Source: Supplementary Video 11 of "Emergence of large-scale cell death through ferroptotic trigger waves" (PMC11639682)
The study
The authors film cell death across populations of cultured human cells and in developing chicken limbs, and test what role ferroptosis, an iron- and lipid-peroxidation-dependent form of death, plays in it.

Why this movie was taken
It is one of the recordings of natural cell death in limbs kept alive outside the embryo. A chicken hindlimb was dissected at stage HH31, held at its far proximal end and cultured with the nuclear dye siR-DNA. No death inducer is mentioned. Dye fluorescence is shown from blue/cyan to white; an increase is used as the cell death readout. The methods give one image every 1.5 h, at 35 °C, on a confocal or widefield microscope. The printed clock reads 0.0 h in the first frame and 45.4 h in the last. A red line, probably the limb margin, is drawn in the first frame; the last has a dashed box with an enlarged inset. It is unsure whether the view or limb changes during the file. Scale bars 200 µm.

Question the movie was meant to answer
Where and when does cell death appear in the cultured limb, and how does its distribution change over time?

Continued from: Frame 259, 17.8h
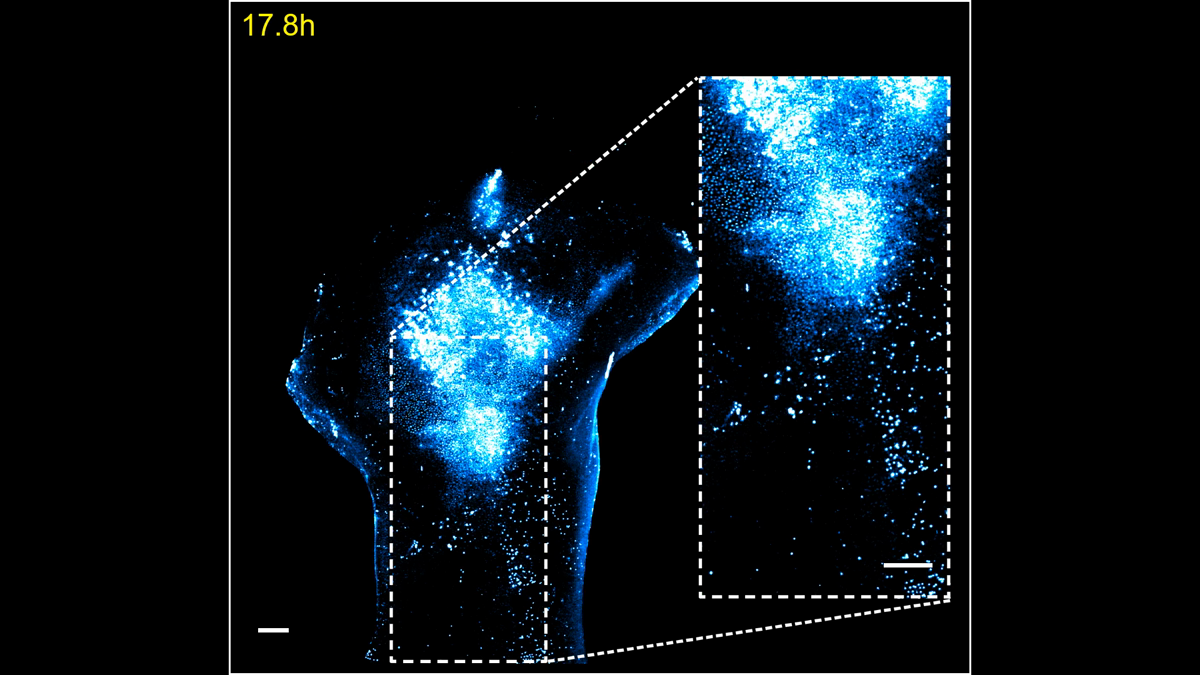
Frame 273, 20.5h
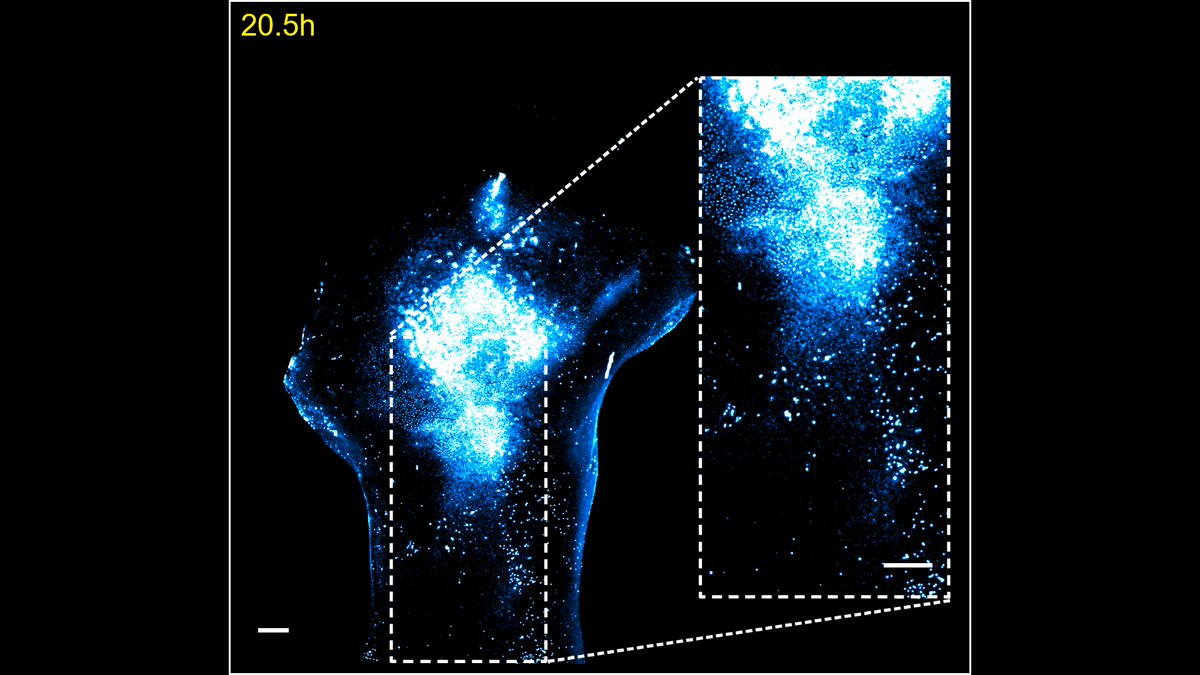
Death is advancing into the shank again while the foot continues toward intense labelling. By 20.5 h the proximal fringe has thickened into a dense field of dim nuclei beyond the core, and its edge has gained very roughly 100-190 µm, nearly all of it in the last 1.4 h. The faint nuclei beside the lengthwise shank band also thicken into a haze a few hundred micrometres farther up. Because a few of them were labelled before the fringe moved, they may be a separate new focus; a thin scatter of dim nuclei now lies between, so the two could also be connected or converging. Old bright nuclei near the proximal end of the view keep their brightness, so a general rise in dye or display gain is unlikely.

The core brightens and its intense area widens, so its cells are still progressing. The oval narrows as labelled nuclei encroach on it, which supports delayed death there.

Fine nuclei also multiply between the digit streak and neighbouring digit. Recurrence of this labelling favours new distal deaths, although the foot is still shifting. The digit-directed strip does not lengthen.

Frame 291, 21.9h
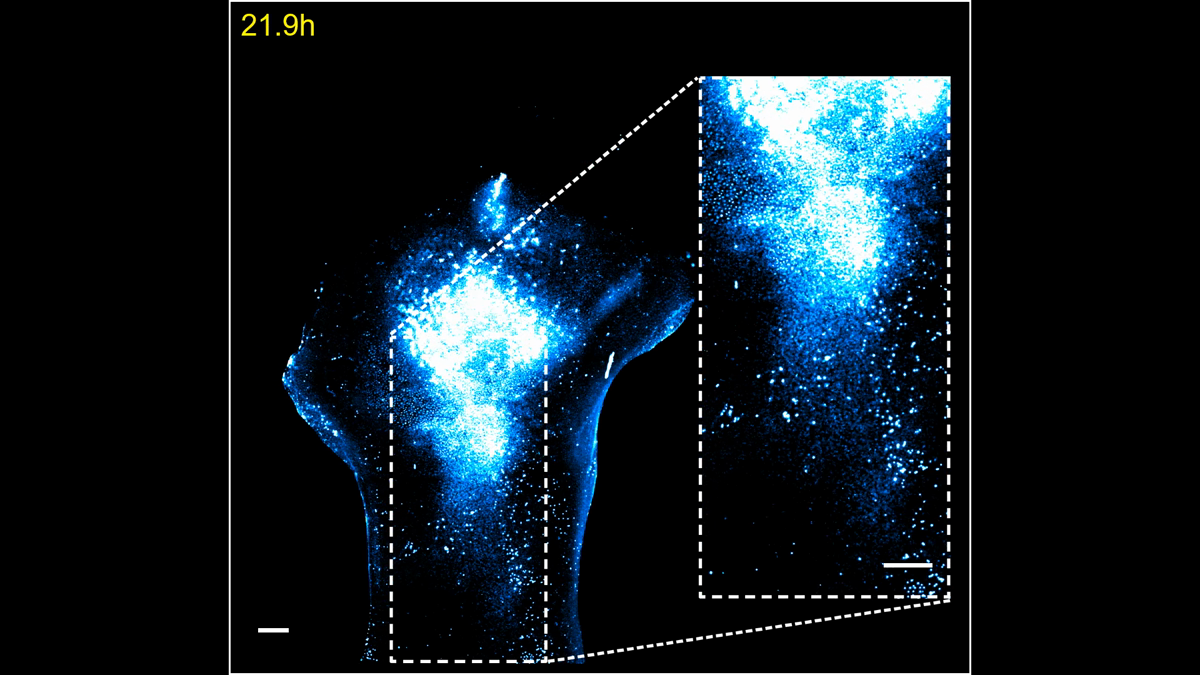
Death has broken through the proximal boundary and is running up the shank, reversing its slow creep there. In this single 1.4 h step the fringe brightens, and a carpet of fine, dim nuclei fills the space between it and the haze beside the lengthwise band, several hundred micrometres up the shank. The old bright nuclei and clumped debris stay put while new nuclei light up between them, so tissue shift or a general dye gain explains this poorly.

The filling is now continuous, but the band-side haze began to label before the fringe arrived, so two zones have probably converged, with cells along the band primed to die earlier. Along the band side the dim edge gains very roughly 200-350 µm, about 3-4 µm per minute, against about 150 µm, or nearly 2 µm per minute, along the middle of the shank. The opposite flank stays dark, so tissue identity probably still guides the spread. A relayed lipid-peroxidation signal fits, but worsening hypoxia or nutrient loss could also release so many deaths together.

The foot changes little: the oval remains dimmer and the digit-directed strip does not lengthen.

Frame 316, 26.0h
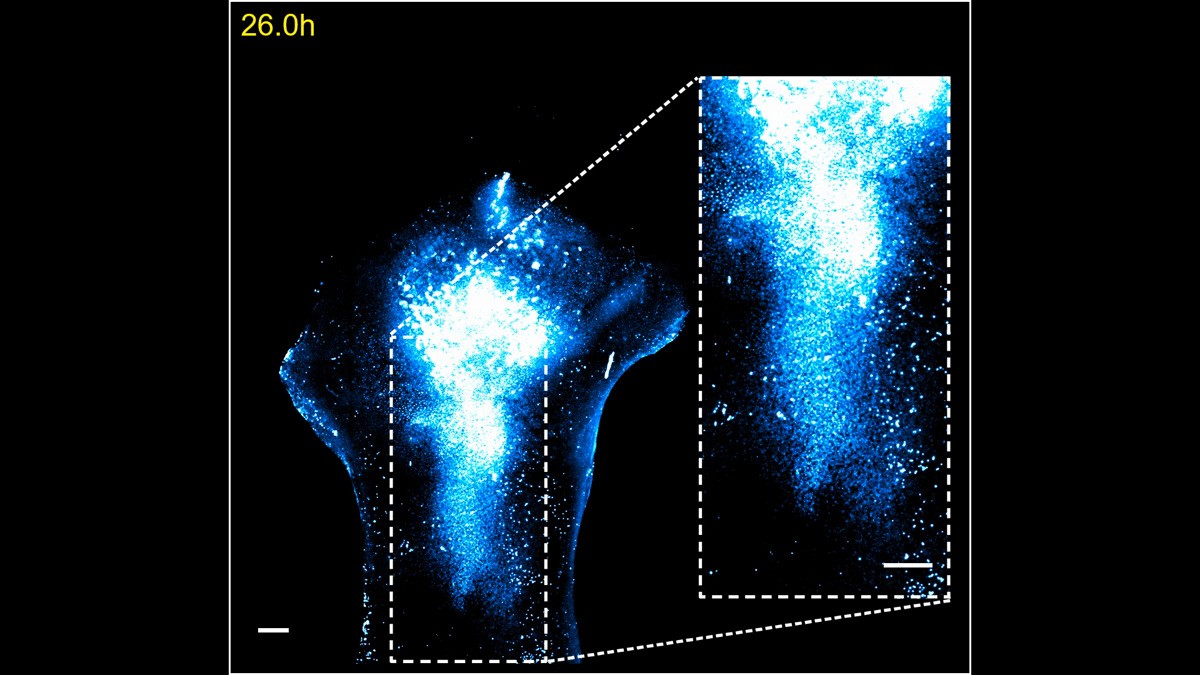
Death in the shank is consolidating into a sharply bounded column, following the sequence seen in the foot: nuclei label faintly first, then fill in and brighten. By 24.7 h the faint carpet has become dense and its central arm has reached a pointed tip. By 26.0 h the column brightens along its length while the tip barely moves. Its dense portion has lengthened by very roughly 400-500 µm in 4.1 h, about 2 µm per minute, partly through tissue already faintly labelled.

The brightest column lies beside the lengthwise band, with a dimmer arm nearer the band and a notch between them. The arm's faint edge still reaches farther up the shank than the column's tip, but the column's cells have moved further into intense labelling. Where death arrives first and where it matures fastest are therefore different tissues. The straight edge against the dark opposite flank suggests that death follows a lengthwise tissue, perhaps muscle, tendon or cartilage. Shared oxygen or nutrient limitation could also synchronise these cells, so relay is not proven.

The core broadens and the oval gains more labelled nuclei, but the digit-directed strip still does not lengthen.

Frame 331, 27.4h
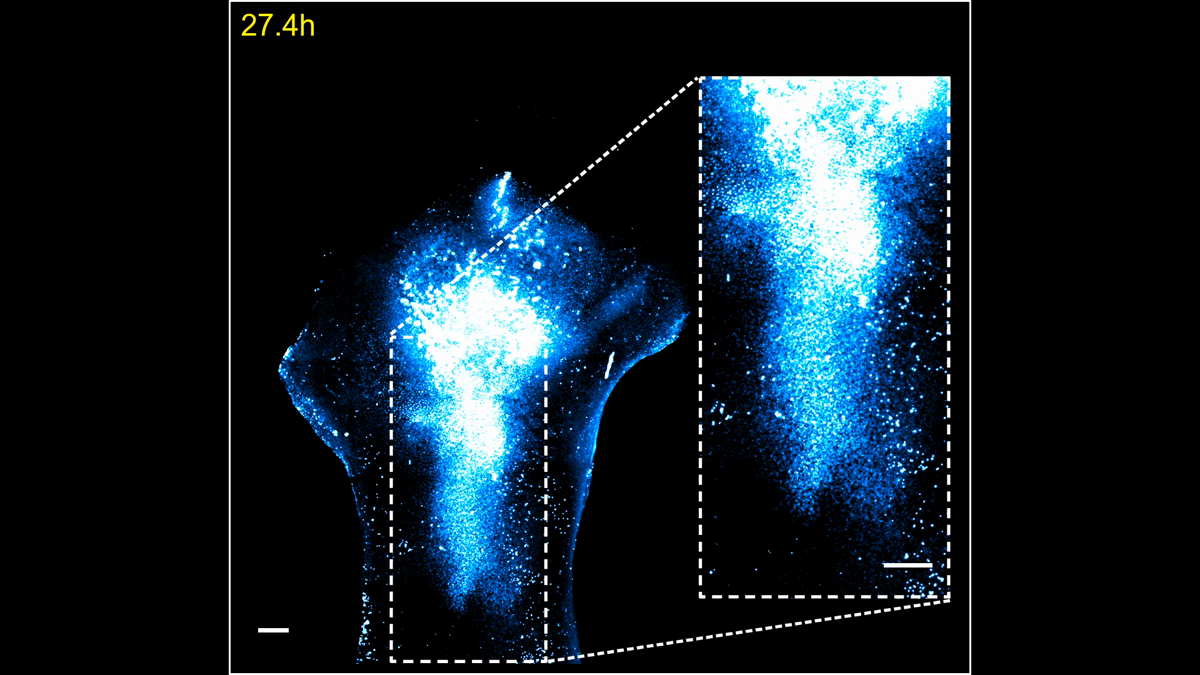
Cells already recruited in the shank are moving further into death, while the zone takes almost no new ground. The column brightens and fills in along its length and the dimmer arm nearer the lengthwise band gains density. Yet the column's pointed tip, the notch and the edge against the dark opposite flank all stay in place for a second step. As in the foot earlier, death seems to advance in a burst, then pause while labelled nuclei progress toward the intense stage. That pattern fits a relay that stalls where cells resist better or the signal fades, but also a batch of cells committed together by a shared stress such as hypoxia.

A side spur of fine nuclei beside the core also brightens, so some slow sideways recruitment or maturation continues there. The distal foot gains only slight haze, and the digit-directed strip still does not lengthen. The old clumped debris keeps its position without seeding a new zone.

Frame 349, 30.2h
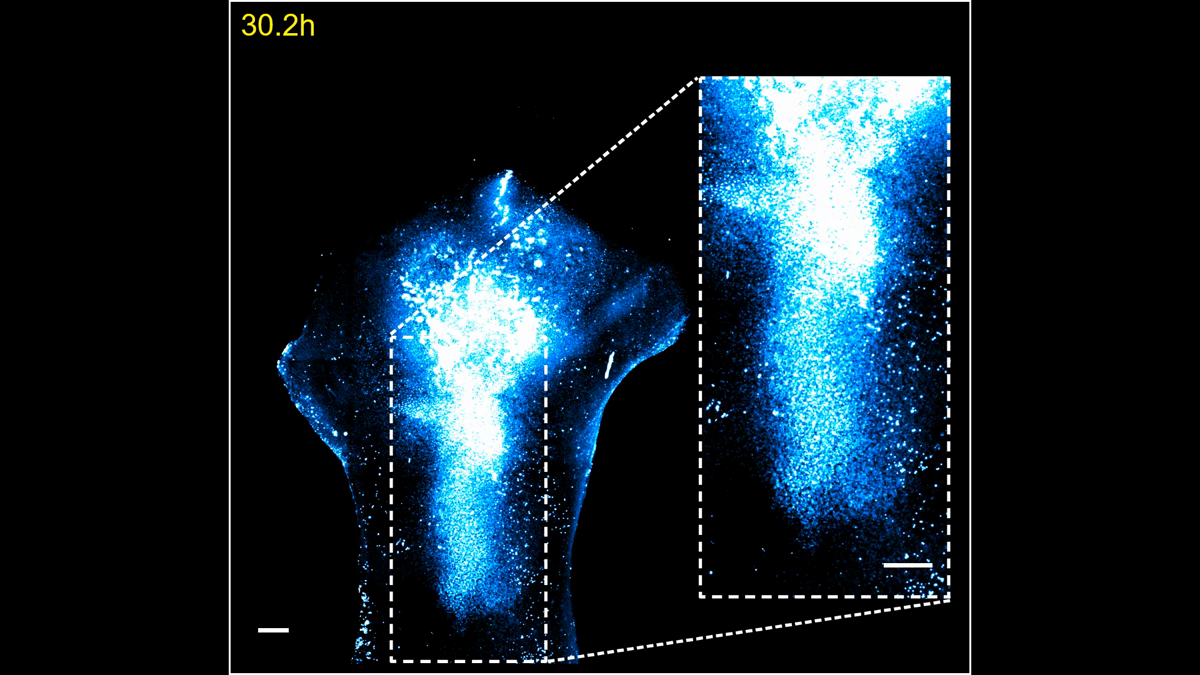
Death in the shank is now spreading sideways more than lengthwise, turning the pointed column into a broad, blunt one. At 28.8 h the pointed end and notch still hold while nuclei inside the column brighten. By 30.2 h fine nuclei have filled most of the notch, joined the dimmer arm to the column, and widened its proximal end by several tens of micrometres toward the opposite flank. The leading end gains only tens of micrometres, with a few dim nuclei beyond it.

The notch cells were therefore delayed rather than spared, like those of the oval, and the edge I read as a tissue boundary is less fixed than I suggested. Filling from labelled sides fits a relay between neighbours, though later independent deaths under shared stress would look similar.

The intense foot zone becomes slightly grainier and less saturated, perhaps from DNA breakdown or a focus shift. The digit-directed strip still does not lengthen.

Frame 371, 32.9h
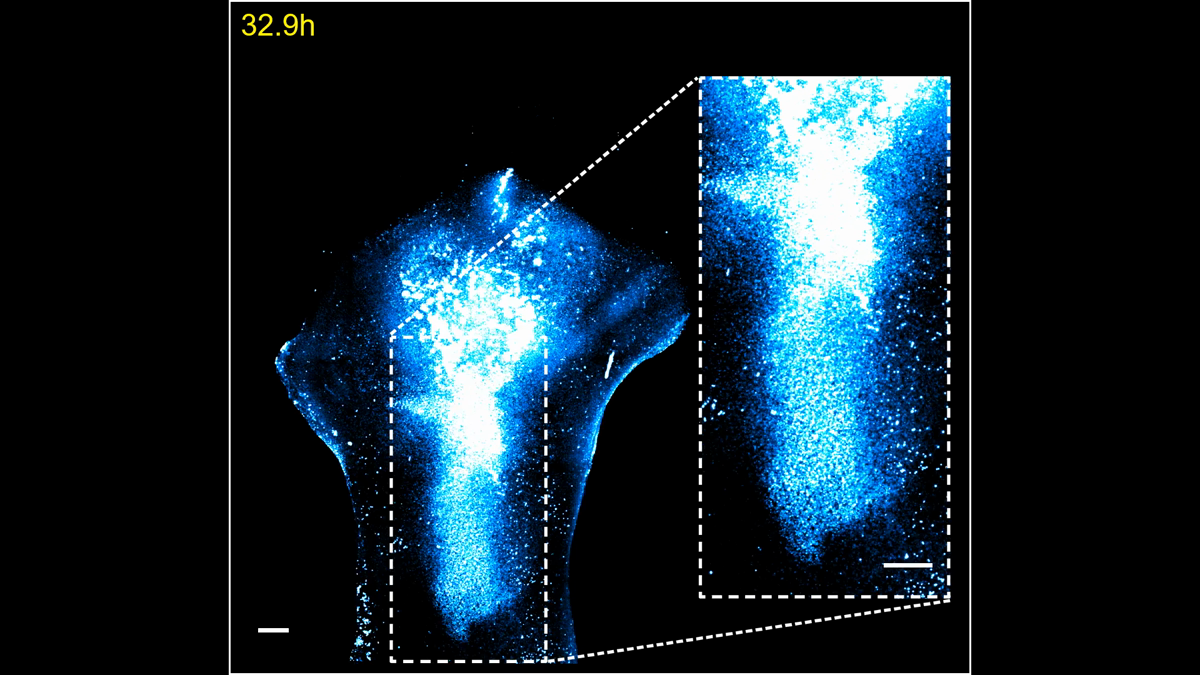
Death is lengthening up the shank again, led by the column rather than by the arm nearer the lengthwise band. The few dim nuclei lying beyond the blunt end at 30.2 h fill into a dense projection by 31.5 h, and by 32.9 h it has brightened and lengthened further. The dense end gains very roughly 140-180 µm in 2.7 h, about 1 µm per minute, well below the earlier bursts. The forerunners again label sparsely before their neighbours fill in, which fits a relay but also independent deaths timed along the shank.

Behind this tip, the notch and dimmer arm brighten until the two sides nearly match, while the arm's proximal edge moves little. Unequal advance suggests that cells along the column's axis are more sensitive or better connected.

The foot zone grows grainier for a second interval, probably from DNA breakdown or debris clearance, although a focus change remains possible. The digit-directed strip still does not lengthen.

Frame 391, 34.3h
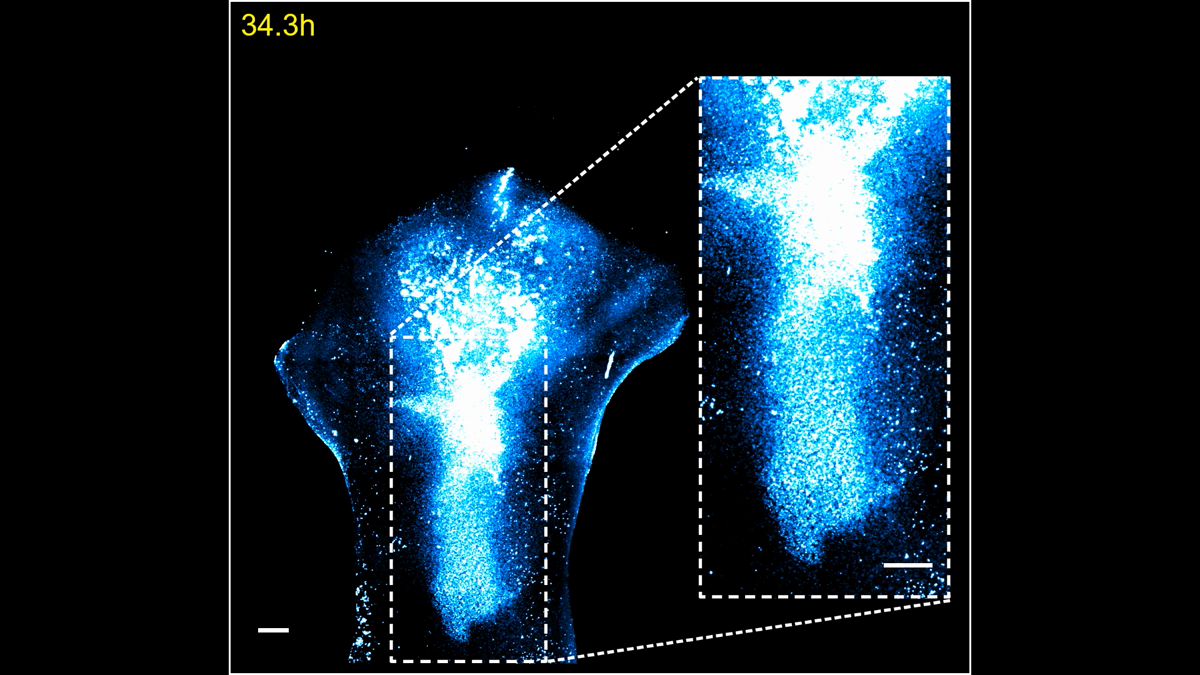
Death in the shank has paused at its leading end, while cells already recruited move further along. The projection that lengthened up to 32.9 h keeps its tip in essentially the same place at 34.3 h, but its nuclei become slightly denser and brighter, as do those in the column behind it and along the arm's proximal edge. This repeats the advance-then-fill sequence at a slower pace, suggesting that the signal is weakening or that the cells ahead are less sensitive. One interval cannot separate a true stop from an advance too small to resolve.

The foot zone breaks up further into separate coarse clumps with dimmer gaps, while the adjoining shank core remains intense. A foot-specific loss like this probably reflects DNA breakdown or debris clearance, and general bleaching explains it poorly, though a small focus change in the foot could contribute. The digit-directed strip and old clumped debris still recruit no obvious neighbours.

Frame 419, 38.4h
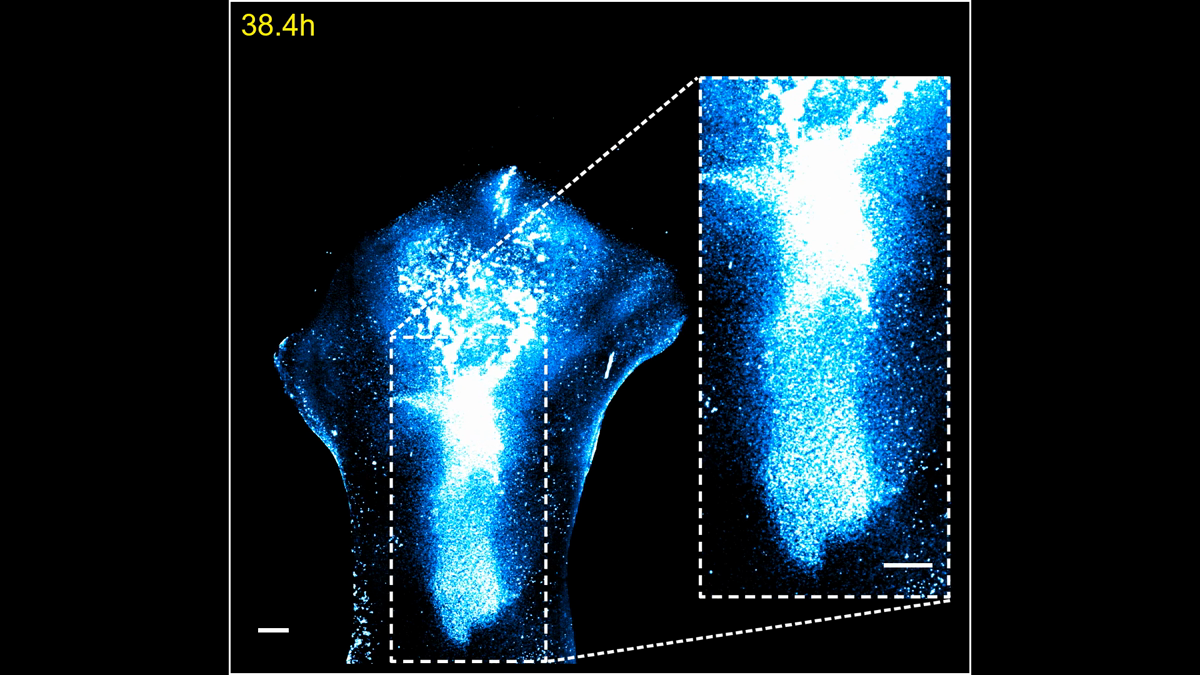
Death in the shank has nearly stalled at its leading end, while recruited cells behind it keep maturing. Over 4.1 h the projection gains only about 30-50 µm, roughly 0.1-0.2 µm per minute, so the last interval was probably a near-stop rather than a brief pause. Nuclei along the arm's proximal end brighten most, making this late-recruited side the brightest part of the column, and its edge creeps forward slightly. Faint nuclei also thicken along both flanks, so slow sideways recruitment continues. A signal weakening with distance, or less sensitive cells ahead, fits best.

The foot zone fragments further into clumps, and the dim oval reappears between two bright tracks running from the core. Around 26-28 h its cells had labelled almost as strongly as the core, so they now appear to be losing labelled DNA, through breakdown or clearance, rather than never having taken the dye. A change of depth could still bring less labelled cartilage into view. The shank core stays intense, which argues against general bleaching. Fine nuclei in the digit reached by the strip become slightly more numerous.

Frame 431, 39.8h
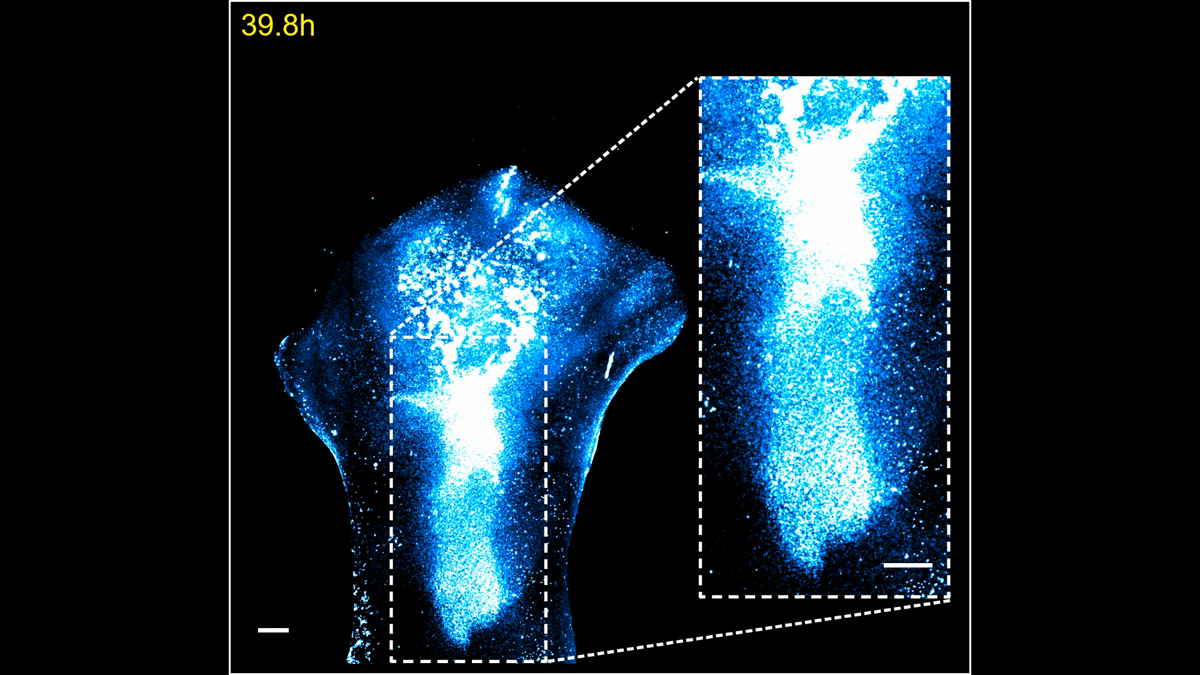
Death in the shank is holding its ground for another 1.4 h, while cells already recruited progress only slightly. The projection's tip and the arm's proximal edge stay essentially in place. Nuclei in the arm just behind that edge brighten a little more, and the faint nuclei along the flank nearer the lengthwise band become marginally denser. These late-recruited cells are probably still condensing chromatin or losing membrane integrity, with no clear relay into the dark tissue ahead.

The near-stop has now lasted about 7 h, from about 32.9 h, against roughly 4 h for the pause before the last lengthwise advance. That leans toward a signal that has faded, or less sensitive cells ahead, though another late restart is not excluded. Shank-wide hypoxia or nutrient loss alone would need to explain why the tissue just beyond the edge remains mostly unlabelled.

The clumped foot zone, the dimmer oval and the intense core show no clear change, so the oval's state remains unresolved.

